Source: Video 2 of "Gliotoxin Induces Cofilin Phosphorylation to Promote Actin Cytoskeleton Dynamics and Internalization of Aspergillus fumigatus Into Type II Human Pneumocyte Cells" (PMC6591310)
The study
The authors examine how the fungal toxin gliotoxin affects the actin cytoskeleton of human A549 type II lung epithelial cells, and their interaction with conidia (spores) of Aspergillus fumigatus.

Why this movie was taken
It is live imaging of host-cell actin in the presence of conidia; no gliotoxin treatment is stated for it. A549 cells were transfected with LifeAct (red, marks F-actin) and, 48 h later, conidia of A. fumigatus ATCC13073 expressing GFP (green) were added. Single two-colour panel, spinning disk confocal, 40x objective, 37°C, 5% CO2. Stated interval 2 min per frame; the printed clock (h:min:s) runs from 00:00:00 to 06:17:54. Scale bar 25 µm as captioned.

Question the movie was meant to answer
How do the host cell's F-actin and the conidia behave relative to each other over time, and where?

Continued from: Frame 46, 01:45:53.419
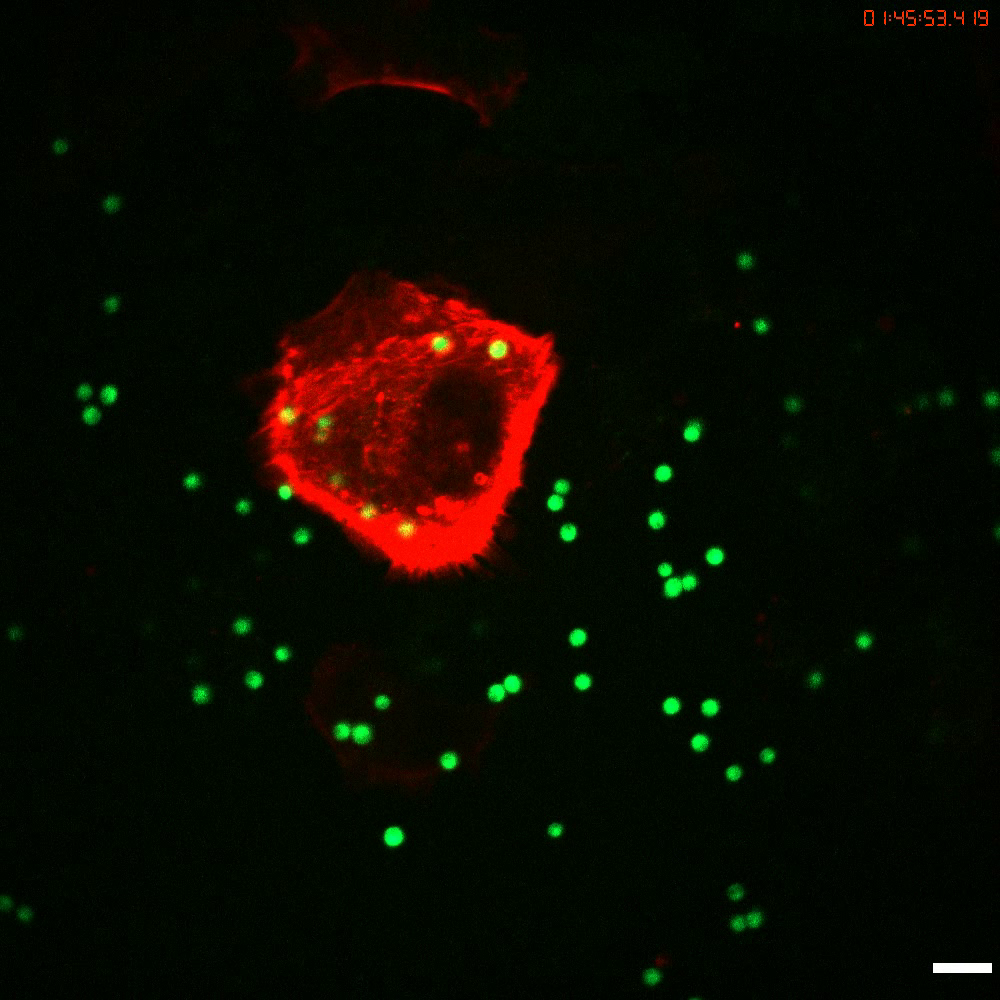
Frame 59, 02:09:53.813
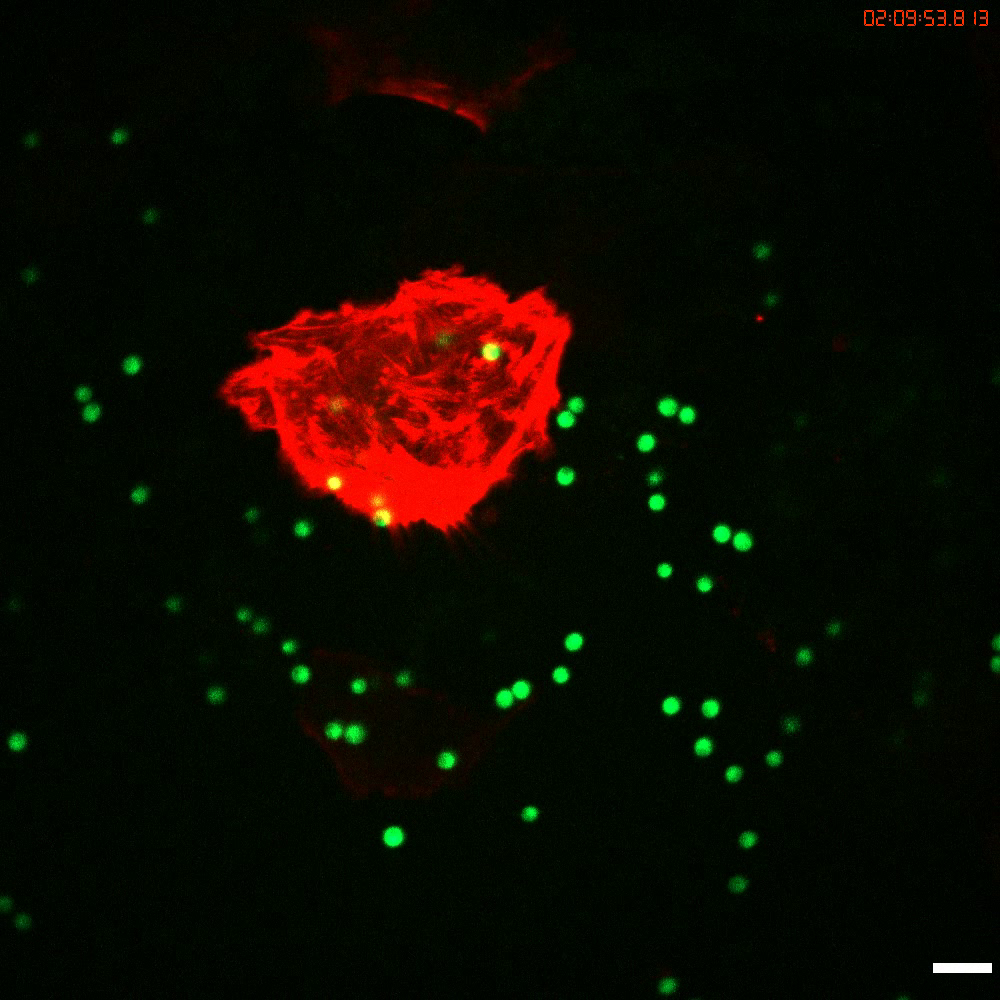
The cell goes on withdrawing its former tail side while spreading a new protrusion from its flank at the broad end. The tail-side margin retreats by over two conidium widths, leaving short retraction fibres. The flank protrusion is faint from about 1:50, as expected of a thin lamella near the substrate. This is the clearest protrusion paired with retraction so far, although the top margin barely advances.

The corner conidium gives the best sign of an actin response yet. A closed LifeAct ring fits its outline and is clearest from about 1:50 to 2:08, even where the spore lies over the dark nuclear region, clear of the bright cortex. Spores outside the cell show almost no LifeAct signal, so this is host actin. The ring fades by 2:10 while the spore stays bright, as after closure, or because focus moved. The spore barely moves throughout, which favours stable attachment or enclosure.

About eight conidia now overlap the cell. One from the flank becomes embedded in dense edge actin and travels inward with the margin, so it is held firmly; four over the interior dim, probably rising above the focal plane. In the last view, fibres replace the nuclear oval and a neighbour's fibres appear too, so focus has probably dropped to the base. The GFP picture there repeats the previous one and cannot show the spores' depth.

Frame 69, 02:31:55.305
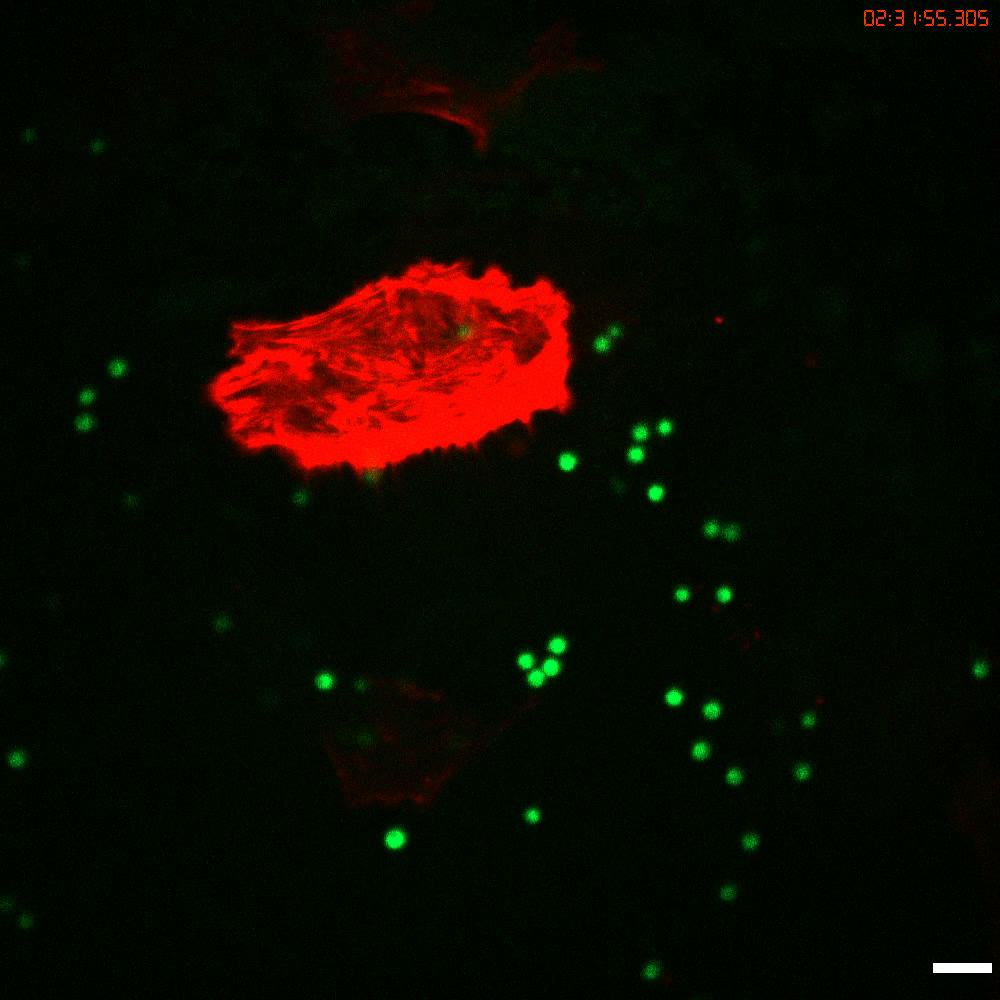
The cell shortens along its old tail axis and reorganises across it. The former tail side withdraws by more than three conidium widths while the opposite margin holds and the flank protrusion gains slightly. Stress fibres increasingly run along the new long axis, toward that flank, and dense actin thickens behind the straightening, retreating edge, probably through actomyosin contraction as tension shifts to the remaining adhesions.

Higher focal sections at about 2:18 and 2:30 hide the basal fibres but show the corner conidium bright within the cortical outline. It therefore lies above the base. Its LifeAct ring is no longer clear in either section, which would fit a transient ring around a closing phagosome but proves nothing alone. It moves inward by over one width by 2:26, so it is not fixed.

Most other spores that overlapped the cell at 2:08 are faint or missing even in these higher sections. They probably sit higher still, on the upper surface, or have been lost, so lying over the cell did not guarantee uptake. A margin conidium travels about two widths inward but ends at the actin boundary, favouring surface attachment.

Away from the cell, four conidia gather into a cluster, perhaps moved by an unlabelled neighbour.

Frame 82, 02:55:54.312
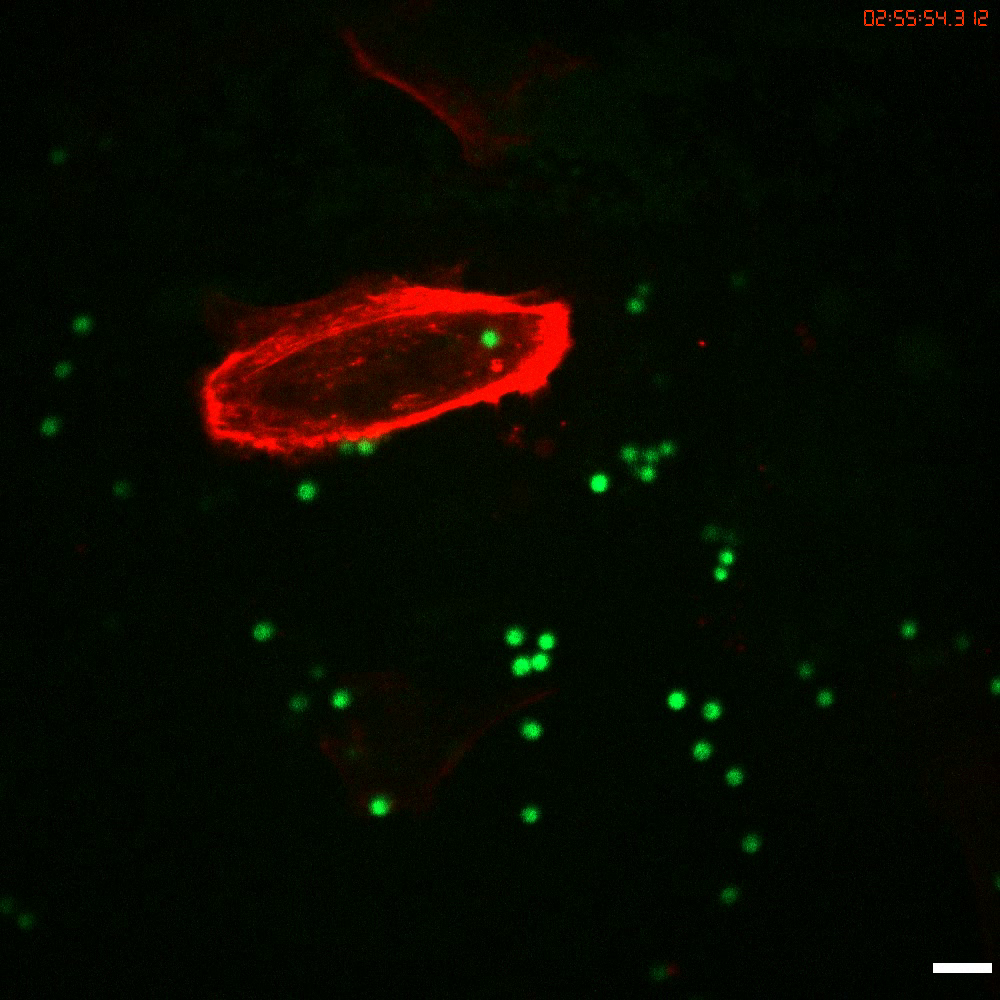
The cell stops its net retraction and elongates slightly sideways, while one interior conidium stays with it. Up to about 2:54 the old tail-side margin largely holds, and the flank at the end of the new long axis gains roughly one conidium width. Stress fibres still point that way, so tension probably remains aligned with adhesions there.

The interior conidium brightens and dims with focus until about 2:46, then stays bright to 2:56 while basal fibres are in view and most outside conidia do not brighten. It has therefore probably settled closer to the base, which would fit enclosure, though a pocket in the upper surface is possible. In the last view the basal fibres abruptly give way to a cortical outline, almost certainly a higher focal section, but the GFP picture there repeats the previous one. It cannot show whether the spore lies at that height. No LifeAct rim marks its position. This is weak evidence against uptake, because strong LifeAct expression itself suppresses actin rings around conidia in A549 cells (PMC8198894). A small nearby actin-rich ring holds no conidium.

The margin conidia stay at the actin boundary, supporting surface attachment. Outside, loose conidia join existing groups, probably moved by unlabelled neighbours.

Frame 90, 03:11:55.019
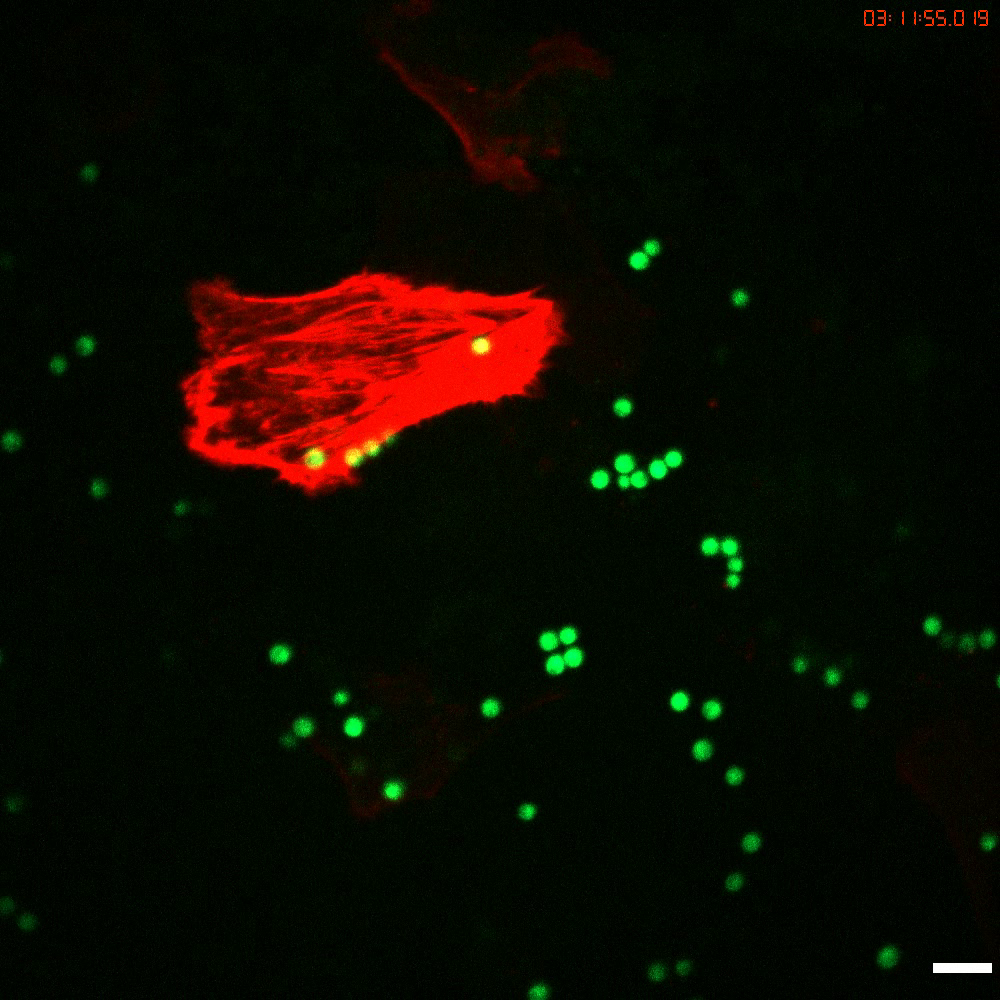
The cell reverses its retreat on the former tail side and spreads a small actin-rich protrusion to meet a conidium. At about 3:00 this conidium still lies outside. Over the next four minutes the margin advances by nearly one conidium width and the conidium moves inward by a full width, so they overlap by 3:04. The edge then nearly holds while the conidium moves inward by almost another width by 3:12, as expected if it is bound and drawn back by actin flow.

This is the clearest local capture of a conidium so far, though whether contact triggered the protrusion is unknown. LifeAct surrounds the conidium, but the dense edge could mask or mimic a cup. Neighbouring margin conidia now also overlap actin, so the earlier case for attachment only at the boundary weakens.

The interior conidium barely moves. A higher section at about 3:10 shows it bright within a closed cortical outline, and it stays bright with basal fibres in view, favouring enclosure without proving it. Three fainter spores also lie within that outline, probably higher up. Stress fibres keep their lengthwise alignment. Their return is mostly lower focus, and the dense tail-side band varies too much to establish actin assembly. Away from the cell, the four-conidium cluster shifts as a unit while others stay put, again suggesting transport by an unlabelled neighbour.

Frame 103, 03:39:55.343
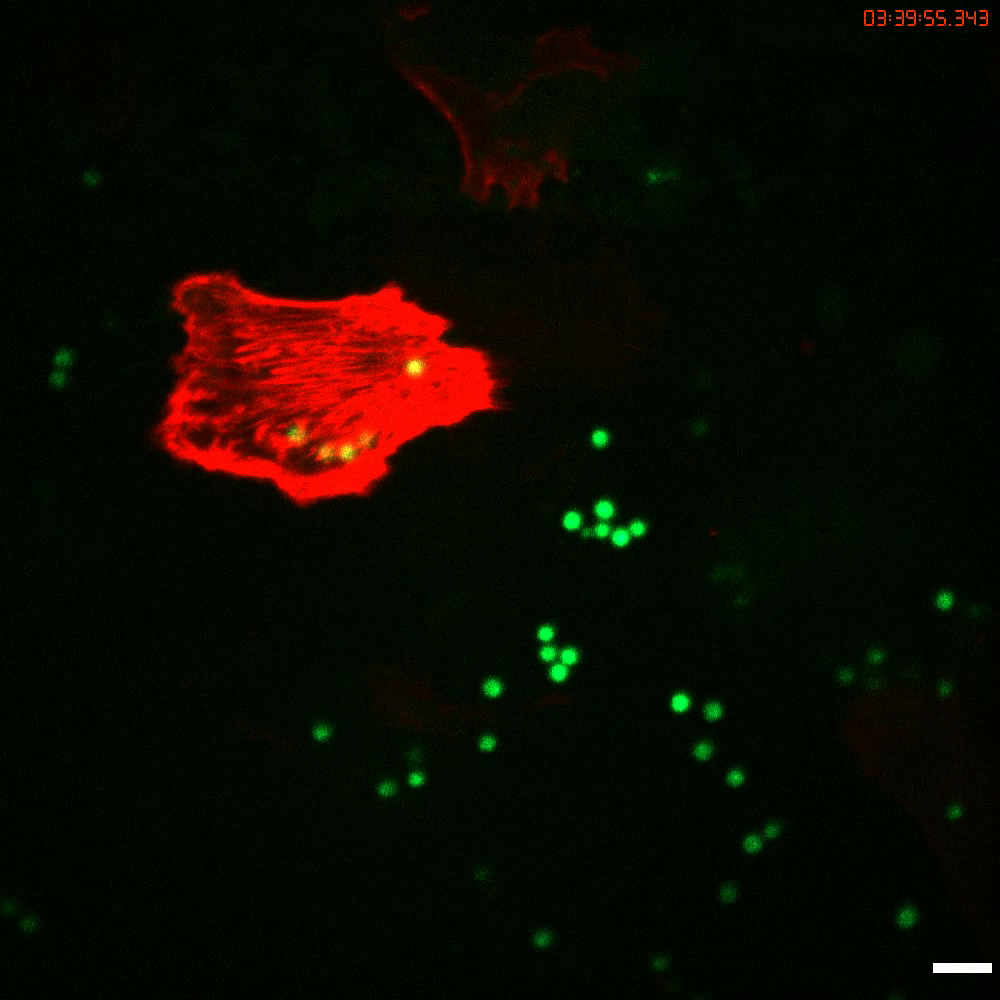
The cell releases the pointed end holding the interior conidium and spreads the opposite end. That tip holds until about 3:22, retracts nearly two conidium widths by 3:28, then slows. A hold followed by fast slip again suggests adhesions failing under stress-fibre tension, while the opposite edge gains about one width. Fibres still run between the ends, so contraction probably coordinates them.

The interior conidium travels about three widths inward, staying a near-constant distance from the retracting tip. It is therefore firmly coupled to the cell, either enclosed or bound on top. Its brief dimming at 3:18 is probably focus.

On the former tail side, the margin spreads past the conidia that lined it, so four now lie inside the outline. Some sit in gaps in the actin, without clear rims. This strengthens the case for uptake of several conidia, but spores pressed on the upper surface would look similar. All conidia remain round, with no germ tubes, and loose ones still drift as groups.

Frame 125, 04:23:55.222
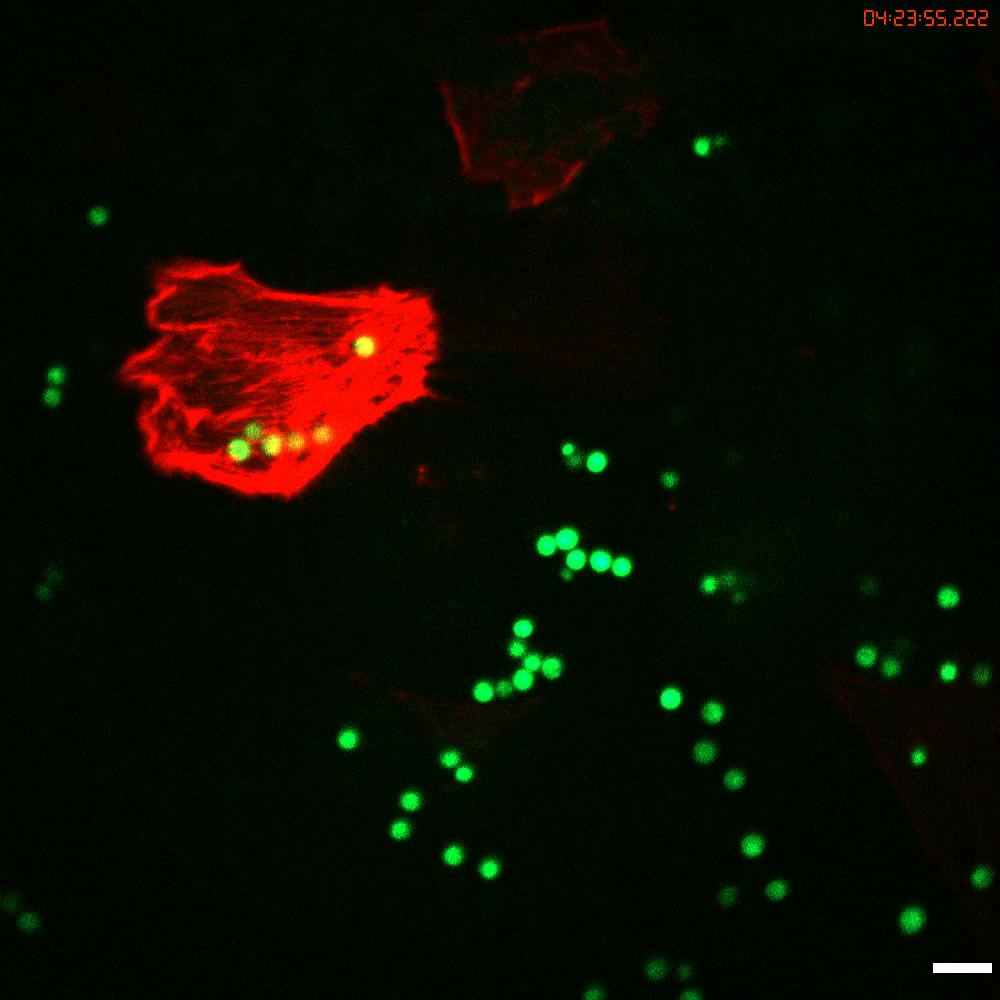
The cell now crawls: one end advances while the other lets go, shifting the body and its conidia away from the former pointed end. That tip holds until about 4:02, then withdraws most of its three or so conidium widths by 4:16. The opposite edge gains nearly two widths after 4:00, splitting into actin-rich lobes with notches between, probably where adhesion or protrusion lags. Stress fibres still span the cell, so contraction probably links the two ends.

Conidia travel with it, by about two and a half widths for the one near the tip. At 3:48 a higher section shows a closed cortical outline with that conidium and four in a row bright inside it; near the base at 3:52 all five dim. They therefore sit mid-height within the cell's contour, strengthening the case for uptake of several, although deep surface pockets remain possible. None has a clear LifeAct rim. A fifth joins the row by 4:10, its entry route unseen.

Conidia remain round, without germ tubes; outside groups still gather and drift.

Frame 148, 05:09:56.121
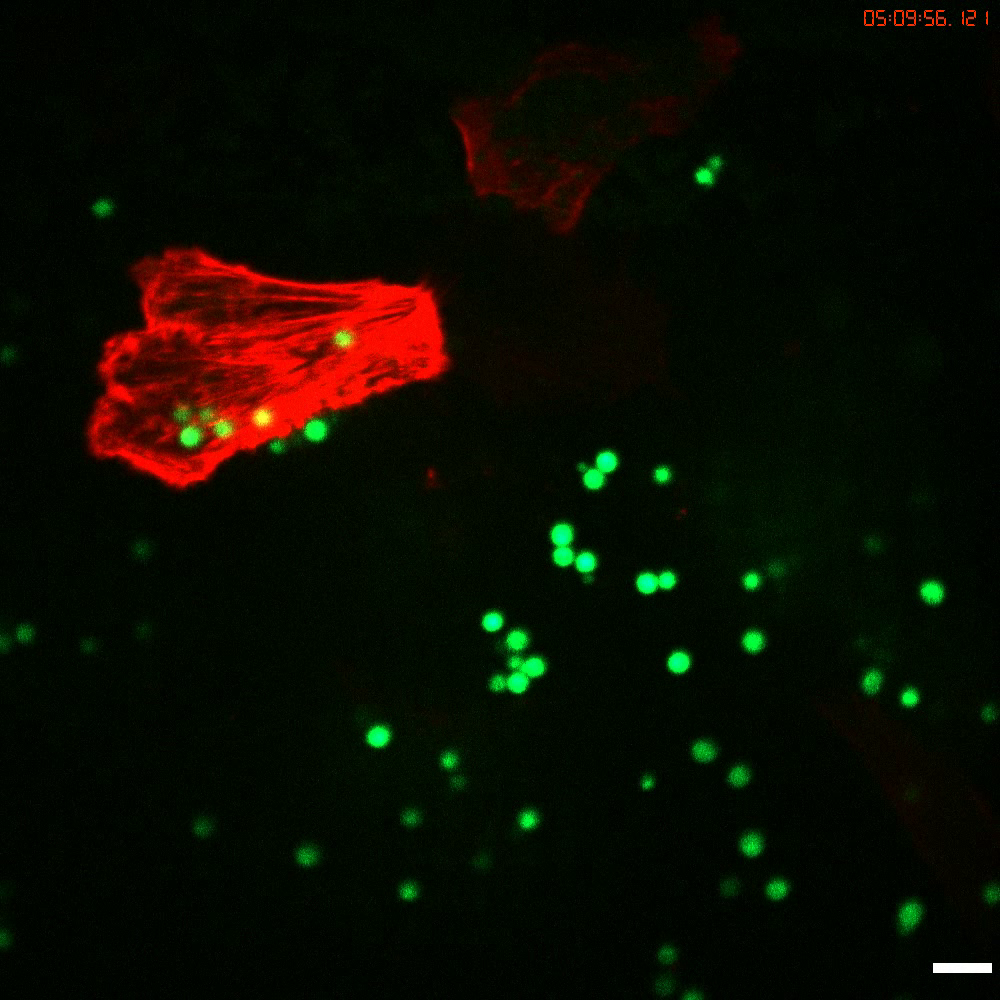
The cell stretches rather than crawls: its front creeps forward while its rear stays anchored. The lower lobe gains nearly three conidium widths, the others about two or less, so protrusion is uneven along the front. Stress fibres become straighter and more distinct, converging on the rear corner. This suggests tension is building against adhesions there, though focus may also contribute. The flank beside the conidia is drawn taut and straight.

The five grouped conidia move about three widths toward the front, matching the lower lobe, and keep together despite some rearrangement, while the one near the rear moves about two widths away from that end. Their forward travel argues against simple rearward flow of surface actin and fits cargo carried inside the cell; spores held firmly on top remain possible. No distinct actin rims appear.

Two further conidia come into view against the flank from about 4:54. All six interior spores remain, so these were not expelled; they probably settled there or were uncovered by the withdrawing margin.

Spores have swollen since they arrived. One lying well away from the cell, slightly oval by about 4:40, is tapered by 5:10, probably the first germ tube. The interior spores remain round.

